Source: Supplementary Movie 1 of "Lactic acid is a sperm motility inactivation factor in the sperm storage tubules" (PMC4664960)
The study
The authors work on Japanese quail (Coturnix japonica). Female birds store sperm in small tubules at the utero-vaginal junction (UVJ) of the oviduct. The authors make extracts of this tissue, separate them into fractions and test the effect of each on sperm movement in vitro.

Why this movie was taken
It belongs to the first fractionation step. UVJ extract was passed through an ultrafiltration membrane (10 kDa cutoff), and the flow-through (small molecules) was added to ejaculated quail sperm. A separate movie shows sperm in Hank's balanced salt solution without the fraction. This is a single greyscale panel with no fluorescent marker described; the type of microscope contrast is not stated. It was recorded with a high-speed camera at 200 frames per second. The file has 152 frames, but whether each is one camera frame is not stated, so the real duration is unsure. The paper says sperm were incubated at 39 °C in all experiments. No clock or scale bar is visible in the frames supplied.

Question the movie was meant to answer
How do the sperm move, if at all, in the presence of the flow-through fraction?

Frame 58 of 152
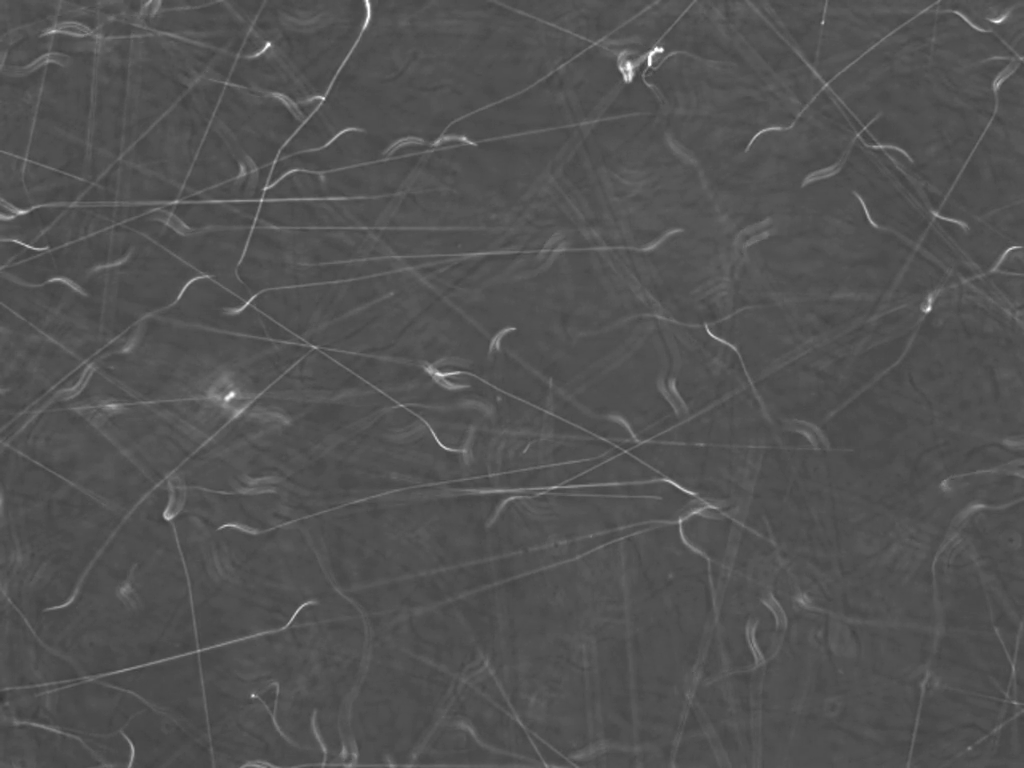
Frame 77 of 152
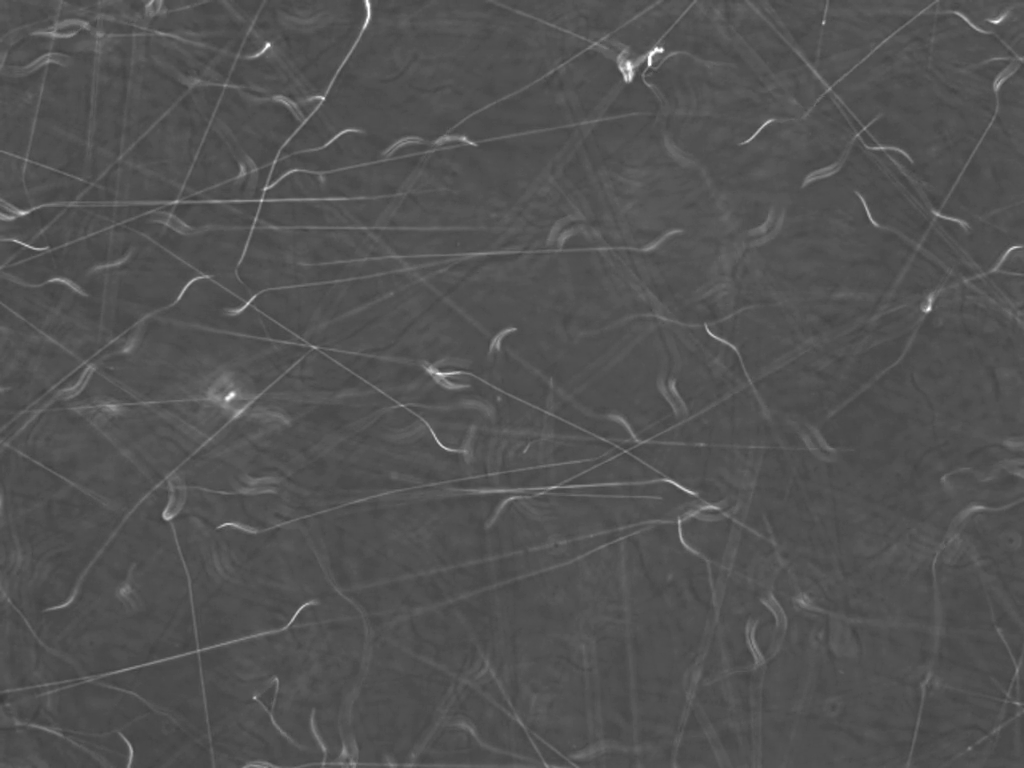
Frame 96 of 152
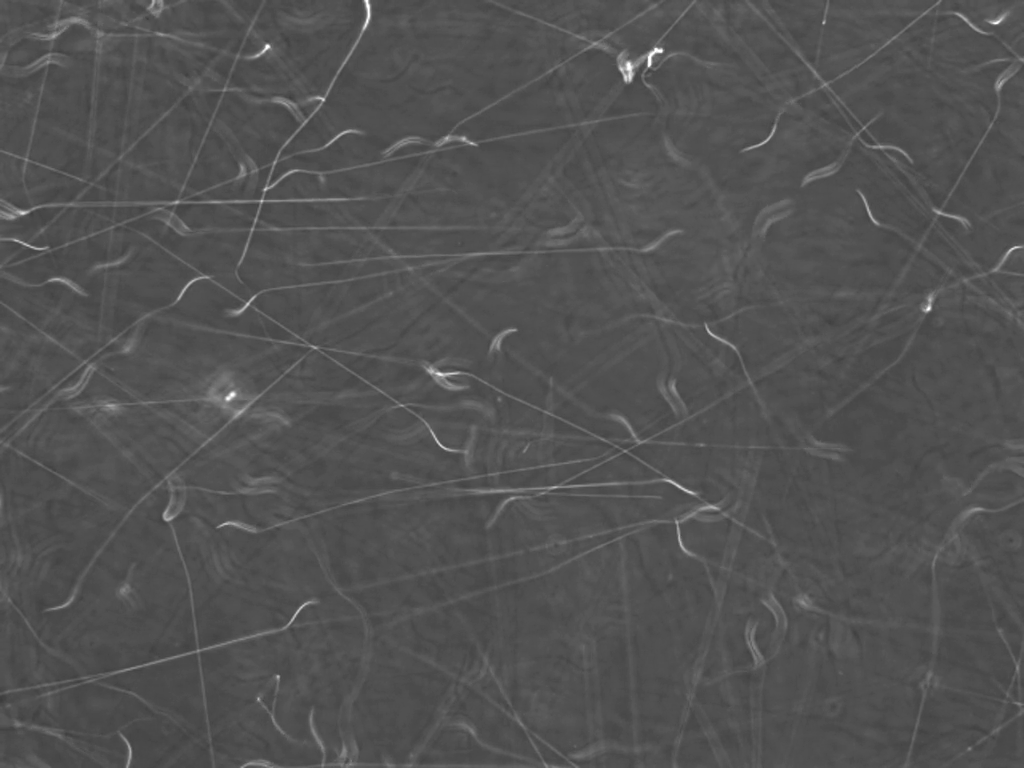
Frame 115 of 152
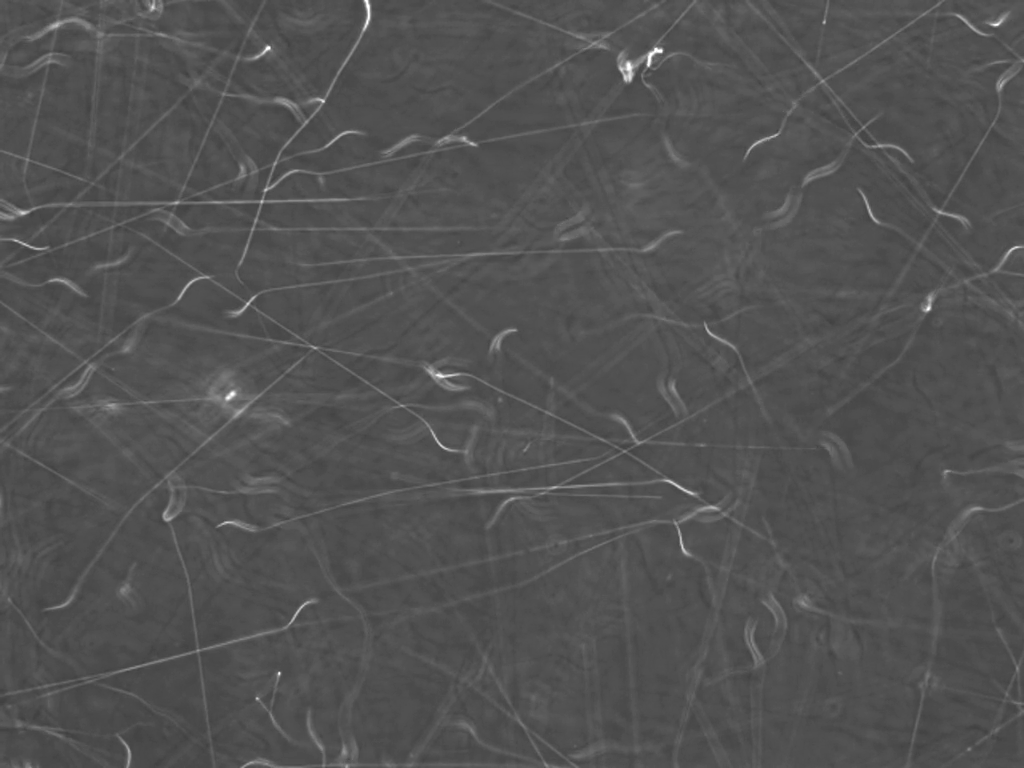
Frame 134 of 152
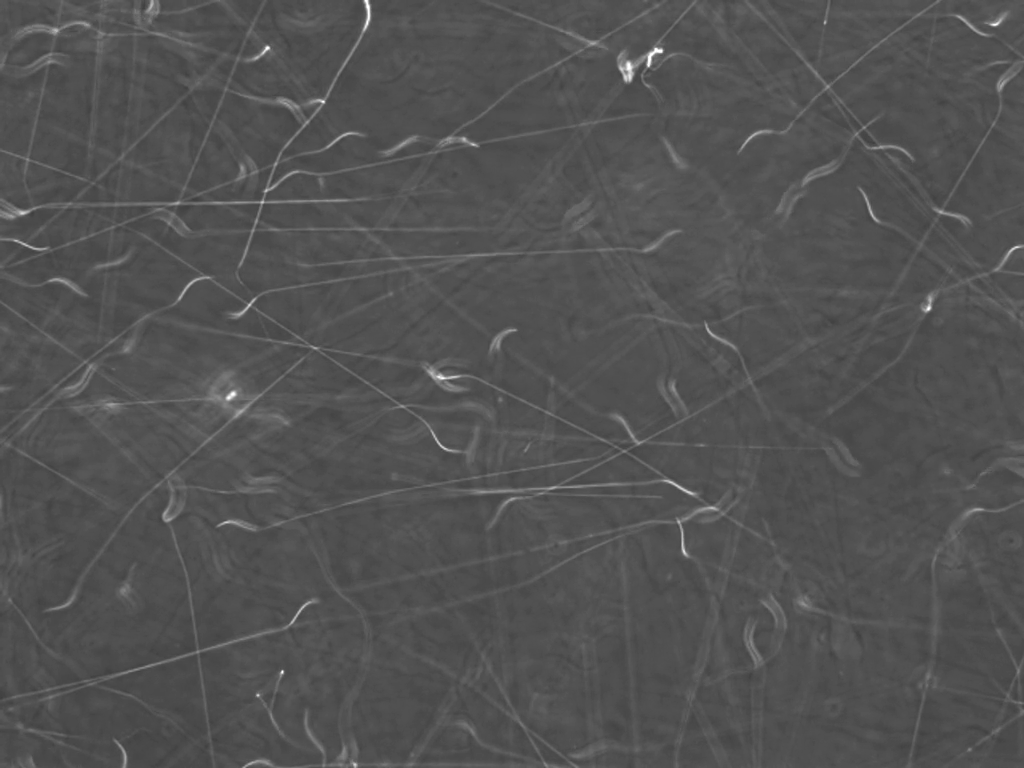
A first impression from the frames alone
A swimmer's beat lengthens and its progress slows around the time it crosses a still flagellum. Seen: the head reaches the straight tail at about frames 44-57 and is beyond it by about 74-78. It then holds a hooked posture from about 74 to 87-91. Before this its cycles took about 15-16 file frames, and afterwards about 20. Its advance per frame also looks roughly halved, and its head ends more upright. The notes treated the pause and the longer cycles as possible ATP loss or gradual inhibition. Inference: the change coincides with an encounter, so local drag or contact of the trailing flagellum with the still tail is a simpler candidate. An axoneme's beat is known to slow under mechanical load. If so, part of the apparent inhibition in a crowded field is mechanical. This is one cell and one crossing, so coincidence is possible.

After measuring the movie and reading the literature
One sperm's uneven beat, not clearly a collision
In the tissue extract, one quail sperm paused and beat more slowly just after its head passed a motionless sperm's tail, but it had held the same pose before its head got there and beat fastest while its head was on the tail, so the movie does not show that the encounter slowed it.

In the flow-through fraction most sperm lie straight and still, but a few keep beating. The first reader followed one faint swimmer past the tail of a still sperm and proposed that the encounter slowed it. The deciding tests (focus series, many crossings, isolated swimmers) cannot be run on this file, so the cause is untested.

The slowing is real. Cycles lasted 16.1, 14.3 and 16.5 file frames, then 28.8, 21.8 and 18.5. But the account left out the start: the first cycle took 25 frames, with an 11-frame hold in the same hooked posture, while the head was still 23 px short of the tail. Speed went 0.40, then about 0.9, then 0.42, then about 0.6 px/frame. The cell moved 11.6-14.5 px per cycle throughout, so slower progress is just a longer cycle. It wavers mainly by staying longer in one bend.

If contact acted as a brake, one would expect slowing during the overlap. Cycles were fast while the head overlapped the tail (frames 37-73), and the beat recovered from 28.8 to 18.5 while the flagellum was seen still crossing it. The still tail showed no beat-locked movement beyond surrogates; a 0.6 px wobble would have been found, 0.3 px might not. The swimmer is a blurred double band and the tail a narrow line, which suggests, without proving, different depths.

Some measurements go the other way. The swimmer's distal flagellum runs toward the still line even in frames 1-20, so the early slow cycle precedes head contact but perhaps not flagellum contact. Late in the movie the flagellum lies along the line. The longest cycle begins as the head clears the tail. A second swimmer crossing another still line kept cycles of mostly 13-14 frames but its last two were 15.5 and 17.0; it also lacks a clean baseline. A third, with no sharp tail across its head's path, varied from 10.3 to 15.9 frames and drifted longer. That is one pausing cell of three timed and two crossings.

In saline, seven progressive tracks had longest-to-median ratios up to 1.48 against about 1.56 here, too few to separate.

The paper scores motility by eye and attributes suppression to acid, with ATP unchanged. Irregular beat intervals, worse in stressed cells, are known from algae; a mouse sperm released from attachment kept its frequency. Ordinary irregularity is the best reading (about 65%); a mechanical share is not excluded (about 10-15%).

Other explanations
(a) Drag or contact of the trailing flagellum with the still tail (first reader), about 15%. For: the longest cycle begins as the head clears the line; the flagellum is then seen crossing the line and late in the movie lies along it; C's last two cycles lengthen to 15.5 and 17.0 as its head clears its own line. Against: 25-frame cycle and 11-frame dwell before the head arrives, fast cycles during head overlap, recovery while still crossing, no tail movement above surrogates, different focus. (b) Gradual chemical inhibition during the clip, about 12%. For: B lengthens (r = 0.57 of period with cycle number), C ends slower, and the paper shows acid inhibition. Against, for A: no trend (r = 0.10); it goes slow-fast-slow-faster. (c) Change of depth or rolling so that the projected head appears to dwell, about 8%. For: out-of-focus head, heading turns upright. Against: actual travel waits with the dwell, constant advance per cycle. (d) File artefact: excluded for repeated or frozen frames, since frame differences are steady after the first ten frames and B keeps beating through A's pauses.

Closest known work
Nearest: PMC7616081 (opened), Wan and Goldstein 2014. Same: interbeat intervals fluctuate spontaneously, become more erratic in stressed cells, and beating recovers after transient hydrodynamic forcing. Differs: Chlamydomonas held on a pipette; what is left as new is only one quail sperm with uneven cycles. PMC4354980 (opened), Babcock 2014: transiently attached mouse sperm; in the cell shown, beat frequency did not change on detachment. Differs: release from attachment, not crossing a still flagellum. PMC3401232 (opened): acid prevents glucose-driven beat acceleration in mouse sperm; chemical control only. PMC4664960 (source, opened): population suppression only.

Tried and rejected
Beat-locked motion of the still tail: |r| about 0.5 looked suggestive but fell inside time-reversed and shifted surrogates. The still tail sags about 2-3 px through the clip, starting before the head arrives, amid small non-uniform field shifts. A dip of about 1 px near frame 112 at x 590-640 is unexplained. My first draft treated cell C as a clean negative and A's first slow cycle as wholly before contact; a check showed that neither is clean and both were narrowed. Automated tracking in saline: 7 progressive tracks (path > 80 px), median cycles 11.5-17 frames, longest/median 1.12-1.48 against about 1.56 for A by a different timing method, too few and too different to call A abnormal. Other saline tracks without progress had ratios up to 5, probably detection noise, so were not used. In the fraction only one oscillating track survived the tracker and fixed-window timing gave no clean cycles, so population rates were not compared.

